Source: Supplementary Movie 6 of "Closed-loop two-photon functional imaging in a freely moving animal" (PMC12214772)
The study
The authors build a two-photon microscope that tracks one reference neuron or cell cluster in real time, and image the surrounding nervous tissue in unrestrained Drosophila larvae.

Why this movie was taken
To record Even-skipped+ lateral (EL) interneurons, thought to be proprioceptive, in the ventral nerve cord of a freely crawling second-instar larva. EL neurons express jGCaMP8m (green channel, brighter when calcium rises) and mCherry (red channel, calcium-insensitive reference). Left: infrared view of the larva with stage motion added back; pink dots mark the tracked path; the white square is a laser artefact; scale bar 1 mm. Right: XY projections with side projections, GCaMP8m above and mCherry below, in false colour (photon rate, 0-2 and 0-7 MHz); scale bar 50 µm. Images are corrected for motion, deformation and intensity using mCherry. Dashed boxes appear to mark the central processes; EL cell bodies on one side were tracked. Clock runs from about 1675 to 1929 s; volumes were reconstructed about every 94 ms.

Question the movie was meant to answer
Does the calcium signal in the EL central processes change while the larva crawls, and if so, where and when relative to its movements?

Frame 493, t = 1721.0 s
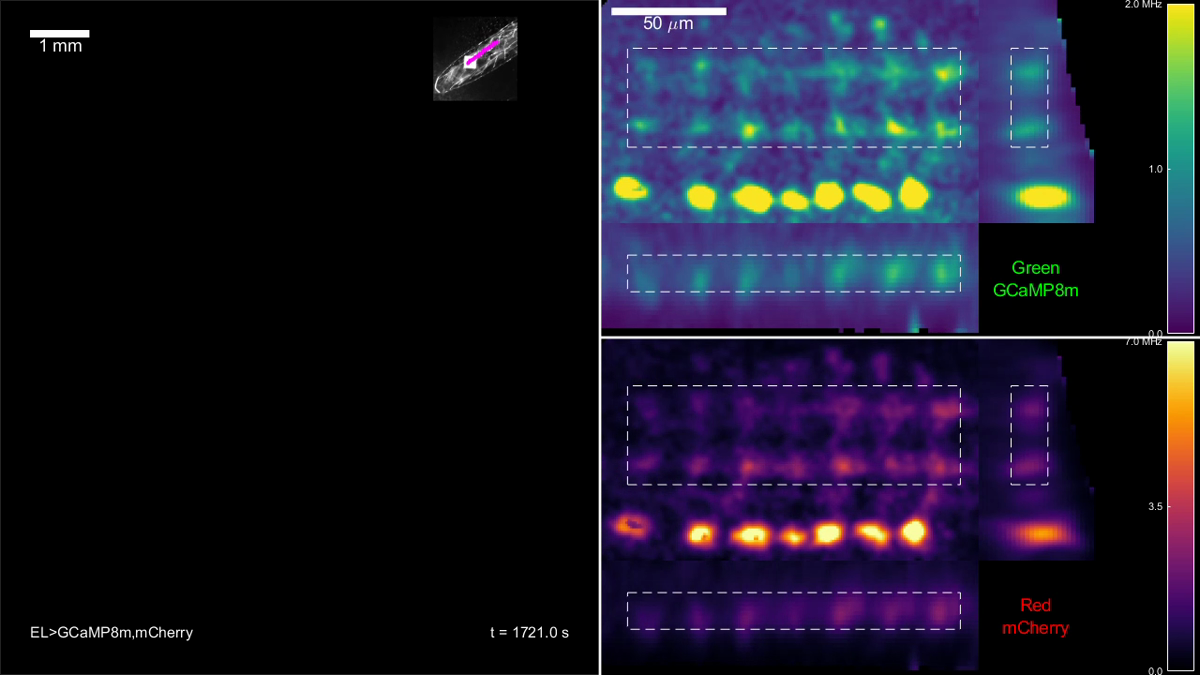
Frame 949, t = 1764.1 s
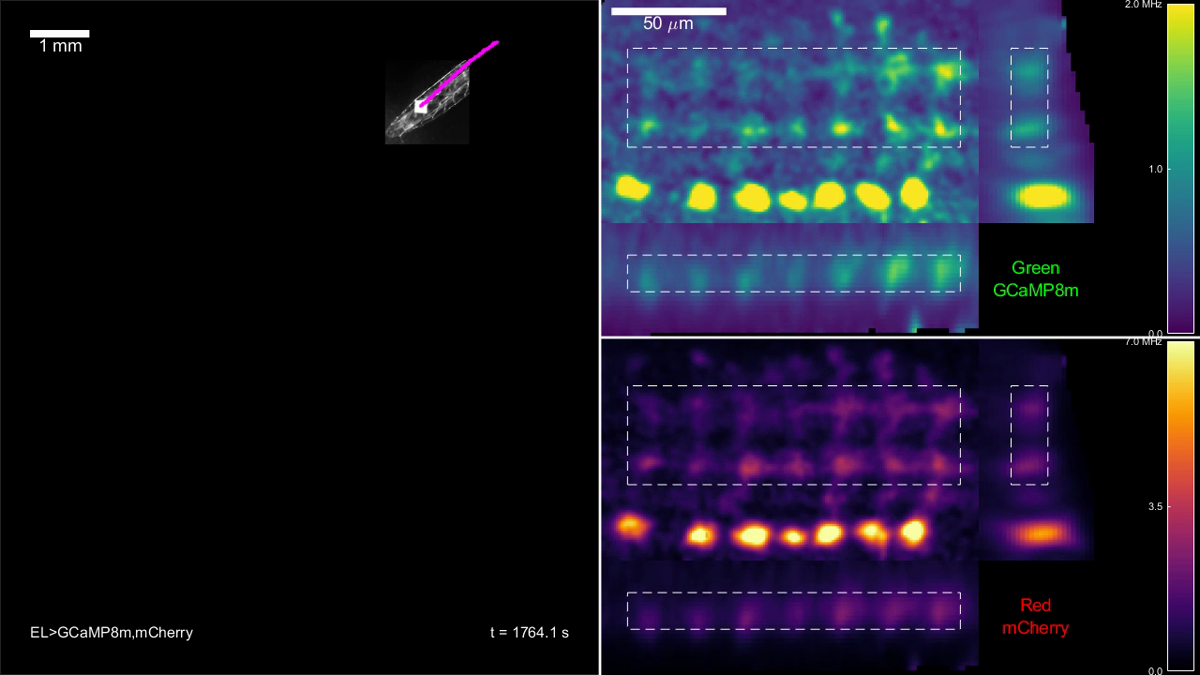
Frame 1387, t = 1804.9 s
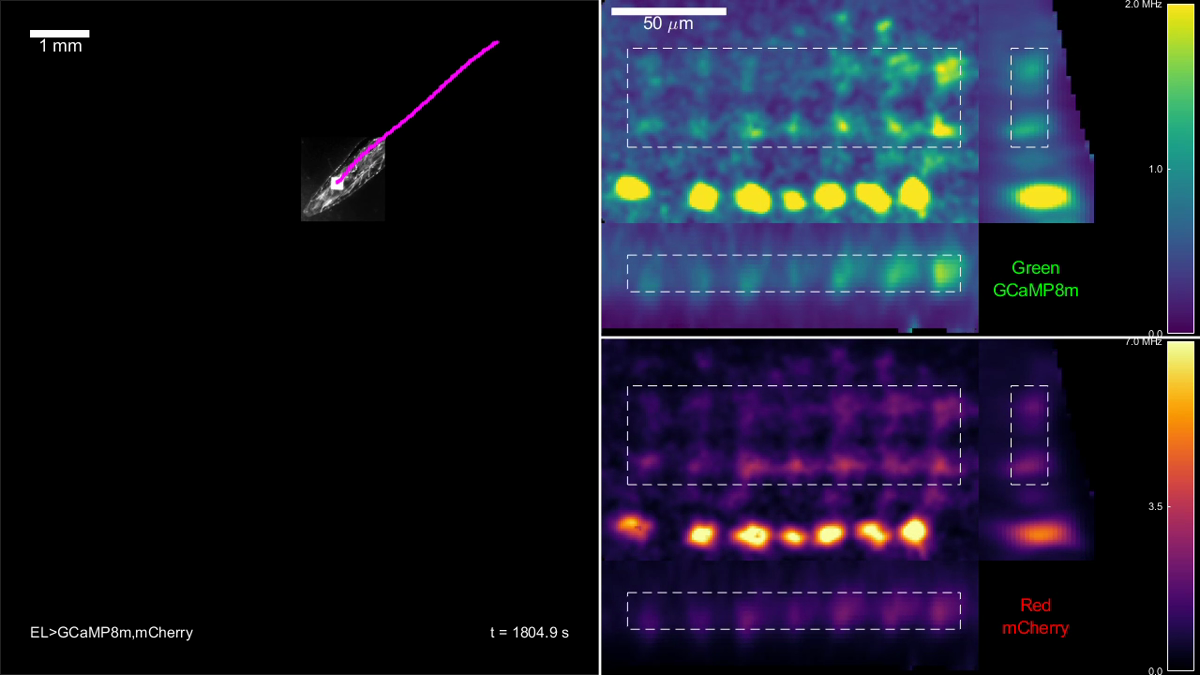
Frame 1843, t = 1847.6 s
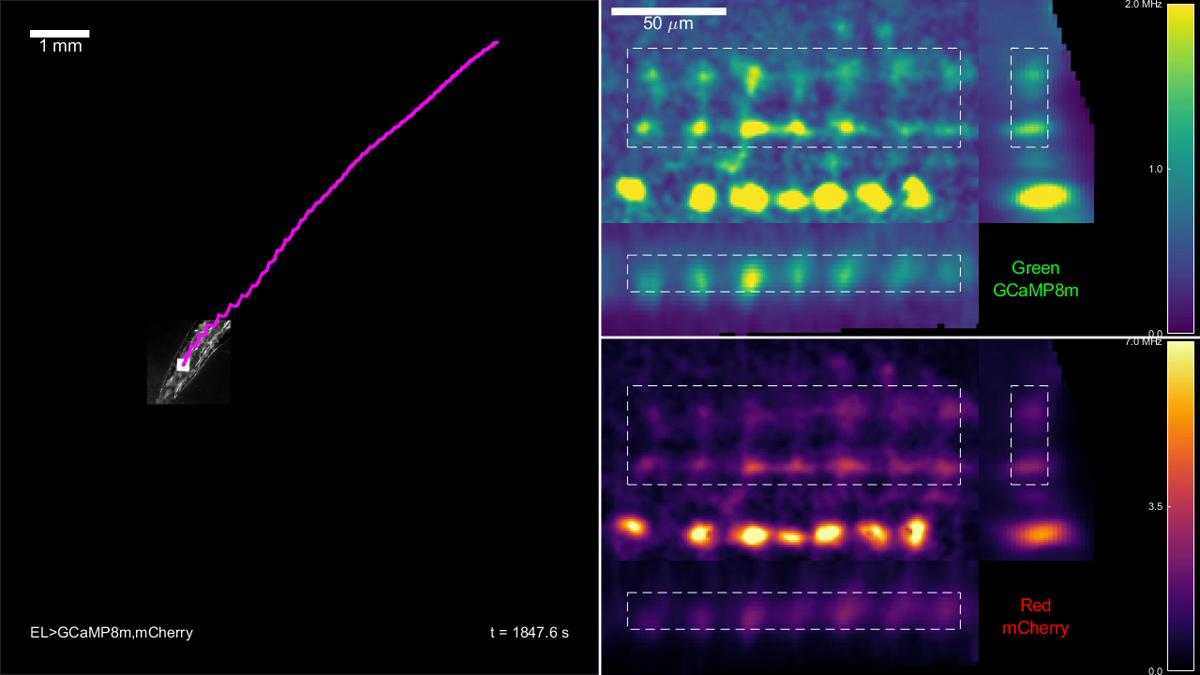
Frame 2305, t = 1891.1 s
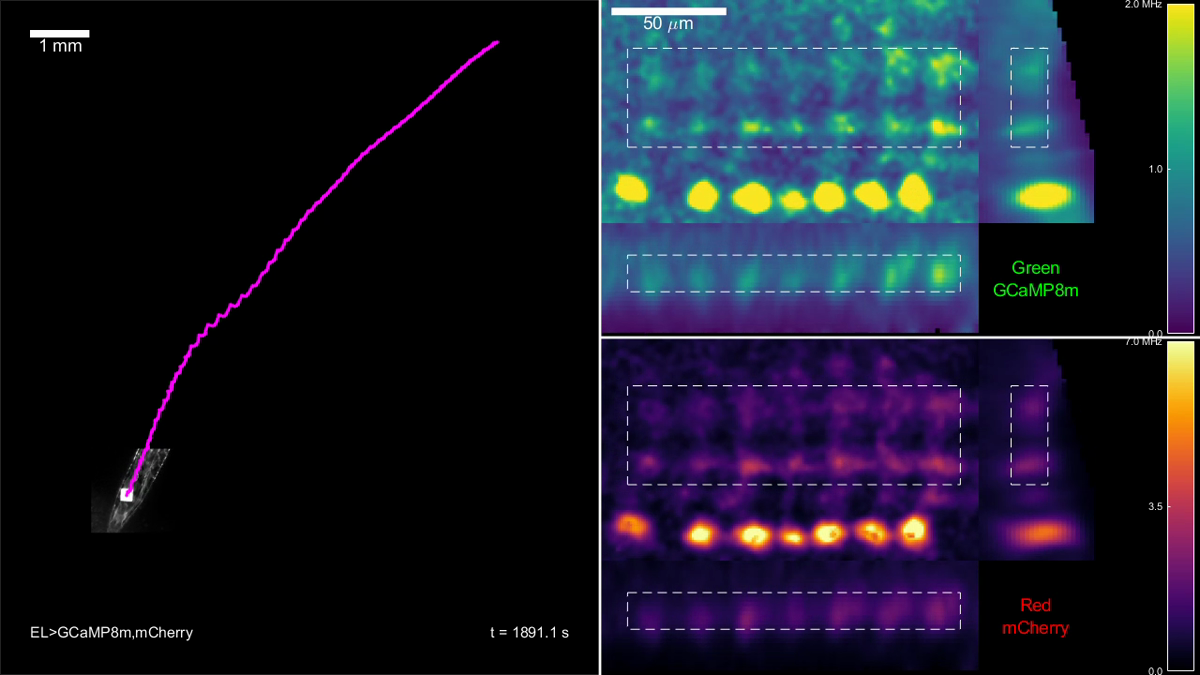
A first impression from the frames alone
Segments 3 and 5 light up across the midline and toward their cell bodies, while segment 4 between them does not visibly do so. As the wave passes, a column of calcium spans both tracts at segment 5 (frames 542, 851, 1315, 2320, 2475) and at segment 3 (frames 25, 696, 1469, 1843, 2243). In the sampled frames segment 4 brightens mainly as a spot in the near tract, with no comparable cross-link or opposite-tract peak. The fourth cell-body cluster is also the smallest in the row. Segment 4 may have fewer labelled ELs, or lack the subtype whose whole arbor is active. mCherry is stronger at tract segments 3 and 5, so uneven expression is a serious alternative. The notes mention cross-links at segments 3 and 5 but not the missing one at segment 4.

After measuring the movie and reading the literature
Segment 4 lights across too, but more weakly
In one crawling fly larva, the nerve-cord segment that seemed not to light up across the midline does so in about five of six strides, more weakly than its neighbours, probably in part because it carries less label.

What could not be tested comes first: labelled cells cannot be counted in this movie, the near tract is clipped at segments 3-5, and no second EL larva is on film. All that follows is one animal.

EL axons cross the midline, so a crawling wave should light both tracts and the rung between them. The first reader saw full columns at segments 3 and 5 but only a near-tract spot at segment 4. The columns are real: their rungs are brighter in phase than out of phase in 72 of 77 and 70 of 79 strides.

The missing rung at segment 4 is not confirmed. It is brighter in phase in 66 of 78 strides by green/red ratio, and in 64 of 78 after local red and neuropil are removed. A map triggered on segment 4's own peaks shows spot, rung and far tract. This evidence has a limit: the neuropil between segments 3 and 4 also rises in 63 of 78 strides, less strongly, and once the neighbouring rungs are also removed only 49 of 78 strides remain positive. Part of the signal is shared with neighbours.

What survives is that segment 4 is weaker. Its far tract is outdone by segment 3 in 69 of 76 strides and by segment 5 in 52 of 76; its rung by segment 3 in 49 and, not significantly, by segment 5 in 43. Its process toward the cell bodies is barely modulated (47 of 78). It also carries less mCherry at all three places and has the smallest cell-body patch. Divided by local mCherry above background, its rung is not below either neighbour and its far tract matches segment 5, but not segment 3. The plain ratio still ranks it below segment 5 in far tract and process. Less label is therefore the likeliest cause, at about 60%, and it is inferred. A response deficit is not excluded. The normal count of 12 ELs in A2-A7 argues against a natural gap, if this is such a segment.

The source paper plots the unevenness without discussing it. Fig. 4g shows segment 4's rung on the far side, weaker than segment 3's; it also shows segment 5's far side fainter than segment 4's, against my ordering. Fig. 4f gives segments 4 and 5 similar peaks. In Fig. S4, 1 of 5 further EL larvae has a one-sided segment, numbered 5, not 4; these numbers are not anatomical identities. Nothing new in kind remains.

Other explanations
(1) A real response deficit or missing responsive subtype in seg 4 (about 17%). For: red ratio lower than seg 3 and seg 5 in far tract and process. Against: equal to seg 5 per mCherry above gap; segs 1 and 6 are equally low in fractional far swing; larval A2-A7 each hold 12 ELs (PMC13723392), if this is such a segment. Not excluded. 
(2) Segs 2-3 are unusually strong, rather than 4 weak (about 13%). For: far swing per mCherry 0.67 and 0.59 in segs 2-3 against 0.26-0.36 in 4-7. Against: seg 5 exceeds seg 4 in most strides. 
(3) Spill-over of neighbours' light creates seg 4's rung (about 6%). For: the 3/4 gap is on phase in 63/78 strides; removing neighbours leaves 49/78. Against: the rung is brighter than both gaps, seen as a line in the own-peak map and in Fig. 4g. 
(4) Motion/intensity residue as main cause (about 4%). For: mCherry swings near green's phase. Against: the rung is on phase in 64/78 strides after removing local red and gaps.

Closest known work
PMC12214772 (source, opened): Fig. 4f,g and S4 plot unequal segment amplitudes without discussion; nearest result. Left over: per-stride counts for the rung and its mCherry comparison. 
PMC13723392 (passages opened): same neurons; 11 ELs in A1, 12 in A2-A7; fixed tissue, no activity. 
PMC8856706 (passages opened): EL axons cross the midline; EL-GAL4 labels ELs to mid larval life; no crawling imaging. 
PMC9333992 (passages opened): early- and late-born ELs differ in function; no segment comparison during crawling. 
PMC12135938 (passages opened): another lineage, not relevant. No paper on an EL segment failing to respond turned up in 7 searches.

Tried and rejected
First-harmonic fits alone underrate seg 5, so phase-binned, own-peak and per-stride measures were added. Near-tract comparison dropped (clipping); cell-body calcium unreadable (saturated). Patch area rejected as a cell count. Matching segment numbers across Fig. S4 larvae rejected. The earlier statement that seg 4 simply equals seg 5 was withdrawn: it holds per mCherry above gap, not for the plain ratio. The raw 67/78 count is not specific by itself, because a neighbouring gap reaches 63/78.

